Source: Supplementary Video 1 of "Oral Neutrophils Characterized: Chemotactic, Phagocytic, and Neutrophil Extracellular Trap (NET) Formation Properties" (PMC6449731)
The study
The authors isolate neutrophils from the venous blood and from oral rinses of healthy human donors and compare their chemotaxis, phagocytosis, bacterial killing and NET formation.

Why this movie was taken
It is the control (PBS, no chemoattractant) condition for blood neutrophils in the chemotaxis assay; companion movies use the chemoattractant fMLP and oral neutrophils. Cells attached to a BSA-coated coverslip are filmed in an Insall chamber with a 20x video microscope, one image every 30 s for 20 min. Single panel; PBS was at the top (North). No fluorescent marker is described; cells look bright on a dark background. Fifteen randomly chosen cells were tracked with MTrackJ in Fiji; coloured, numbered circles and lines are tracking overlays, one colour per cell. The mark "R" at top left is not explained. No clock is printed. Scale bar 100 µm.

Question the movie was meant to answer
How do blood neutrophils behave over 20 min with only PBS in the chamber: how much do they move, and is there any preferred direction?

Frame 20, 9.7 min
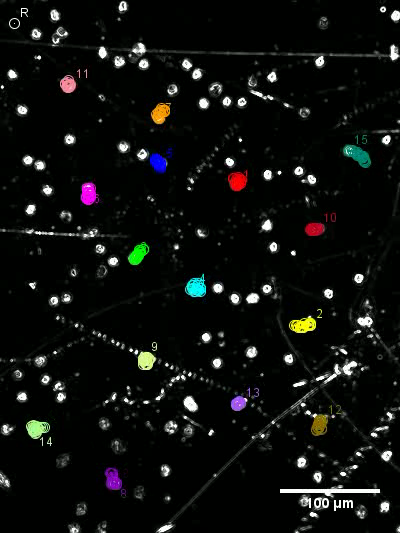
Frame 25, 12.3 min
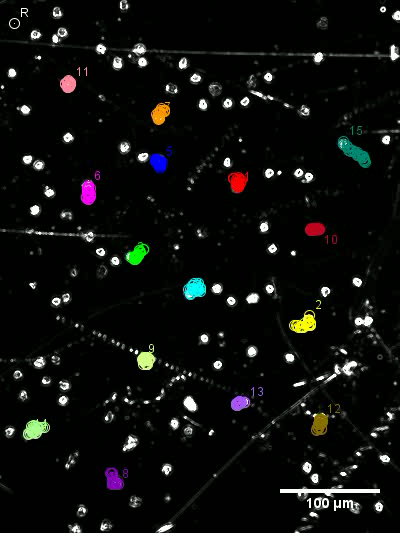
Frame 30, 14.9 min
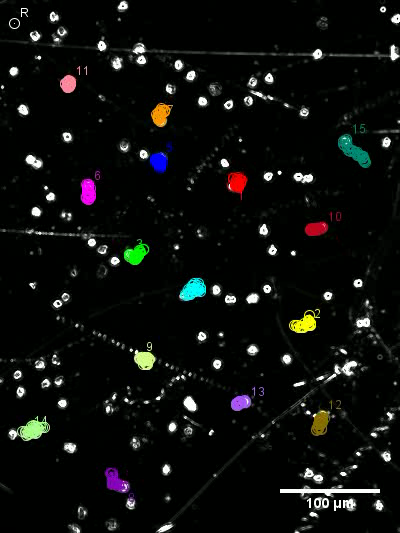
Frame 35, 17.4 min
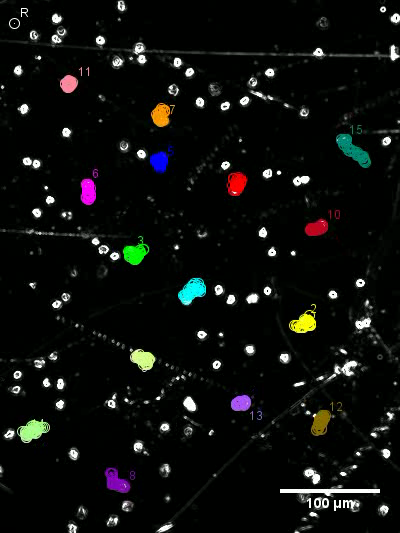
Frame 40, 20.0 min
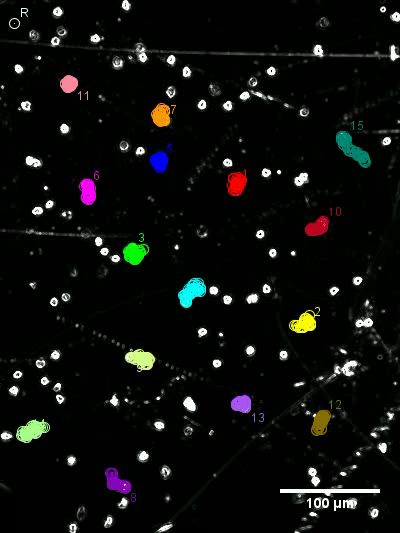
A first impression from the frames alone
Repeated stretch-and-shorten cycles in one neutrophil without chemoattractant. Seen: a cell that leaves a close pair dims, then elongates to about 25-30 µm and shortens. It elongates again to about 20 µm twice, each bout lasting roughly 1-1.5 min. It covers about 60 µm over the film, mostly sideways, while most neighbours stay compact. Known: neutrophils can self-polarize, with actin protrusion opposed by myosin contraction. Inference: front and rear form but are not stabilised, giving an excitable, inchworm-like rhythm instead of either rest or persistent migration. Three bouts are too few to establish a period, and focus or brief overlap with a neighbour may exaggerate lengths.

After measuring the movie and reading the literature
One unstimulated neutrophil stretches, snaps shut, then wobbles
In a control film without attractant, one blood neutrophil that wandered unusually far made one clear stretch-and-snap step, but its later lengthenings were small and the repeated cycle the first reader described is not established.

The claim of a rhythm cannot be tested here: there is one large event, two small ones, 30 s sampling and no marker or inhibitor. What can be tested is whether the shape changes are real and exceed those of other cells.

Unstimulated blood neutrophils in this film mostly stay put: among 59 single-like tracks the median net displacement is 5.9 µm and the 90th percentile 16.6 µm. The cell picked by the first reader moved 61.8 µm, against 27.4 µm for the next and about 50 µm for the farthest track in the paper's PBS plot. The authors' 15 tracked cells did not include it.

Its first stretch is real. After leaving its partner the cell goes from a round 16 µm outline to a 27.5 µm dumbbell at frames 23-24, then shortens to 20 µm at frame 25 and 17 µm at frame 27. The front advanced about 16 µm, the centroid paused, and the rear jumped about 10 µm in one interval. Only 1 of 42 other single-like tracks had as large a length range in the same window. The shape is stable across thresholds 25-40 and no second cell joins or leaves.

'Repeated' does not hold well. Later lengths reach only 18-20 µm, partly because a small bright knob is counted. In frames 26-40 the length range is equalled or exceeded in 6 of 37 other tracks, though two peaks occur in only 3 of 37. The cell is thus more active than most, but its late bouts do not stand out by size; spacing is uneven.

The earlier dimming is partly local: four neighbours in the same corner fall to 0.65-0.81 of their own median at frames 17-21, while 48-50 cells elsewhere do not. The target falls further, so focus or height is only part of it.

In the other films a large stretch is seen in 1 of 68 tracks with fMLP and in no clean case among 51 tracks of oral neutrophils, which have half as many frames. A neighbour in the main film stretches once to 22 µm.

The source paper plots centroids only. Extension followed by rear retraction is the standard description of neutrophil crawling, spontaneous migration is known, and faster shape oscillation has been cited (originals not opened). Unstable front and rear with excitable dynamics remains inference. I judge this a genuine but ordinary crawling step in one unusually mobile cell.

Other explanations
1. Two touching cells at frames 23-24: one outline before and after, no partner arrives or leaves. A hidden out-of-focus partner is not strictly excluded. About 5%.
2. Focus, height or brightness change inflating length: 4 of 4 measured-region neighbours as a group dim (median 0.65-0.81), but they do not take on a 27 µm dumbbell at frames 23-24, and the length holds over thresholds 25-40. It affects the dimming and area; as main cause about 10%.
3. True excitable or periodic inchworm oscillator: 1 large event and unequal spacing (peaks at frames 23, 32, 36). In favour, its peak count (2 in frames 26-40) is matched by only 3 of 37 others. About 7%.
4. Drift or flow dragging a tethered cell, the snap being tether release: static debris is stable and single-like tracks move little (median 5.9 µm), but some lower-left neighbours also move rightwards. About 8%; could combine with the best explanation.
5. The late knob is debris, a bleb or a uropod: cannot tell; it moves with the cell.

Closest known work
Nearest opened: PMC3808352 (passages). It describes neutrophil crawling as extension, attachment and rear retraction, with failed retraction giving long cells. Same: long shape and rear release. Different: mouse cells, fMLP, filamin-A loss; it reports lack of polarisation without fMLP on BSA. What is left as new here: only that one human blood cell in PBS did such a step on BSA-coated glass.
PMC6177179 (passages): blood neutrophils migrate spontaneously without attractant; whole blood in microchannels, about 21 µm/min, no shape cycles reported in the passages read.
PMC10769930 (passages): review citing Ehrengruber et al. 1996 on human neutrophil shape oscillations, and Dictyostelium stepping without cues with a 1-2 min period. The 1996 paper was not opened.
PMC10646312 (passages): cites neutrophil shape changes on a scale of about 8 s (Hartman et al. 1994), faster than this film samples; dumbbell shapes on stalling in Naegleria. Hartman 1994 (PMC1225639) was tried and unavailable.
PMC2864235 (passages): amoeboid motility as alternating protrusion and retraction; a method paper.
PMC9054779 and PMC11219036 (passages): general motility, nothing closer.

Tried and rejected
Against the reading or discarded: (1) Automatic search for Feret 24 µm or more gave 25 of 101 main tracks, but most of those checked by eye were touching pairs, debris or scratches. (2) Of five main-movie tracks passing the 1.5x stretch rule, the target is the only clean one; three lie on scratches or debris and one, starting at (151,493), is a brief dim distortion. The 'other tracks' in a check still include these, so the later-bout comparison is somewhat unfavourable to the target; the median other range is 2.8 µm. (3) The later peak count is matched by only 3 of 37 others, which speaks against calling the later shape changes wholly ordinary. (4) Local dimming is shared by neighbours (n = 4). (5) Periodicity was not tested by spectrum, since there are too few events. (6) The threshold-40 track merged with its neighbour at frames 6-9 and 15; lengths there were discarded.

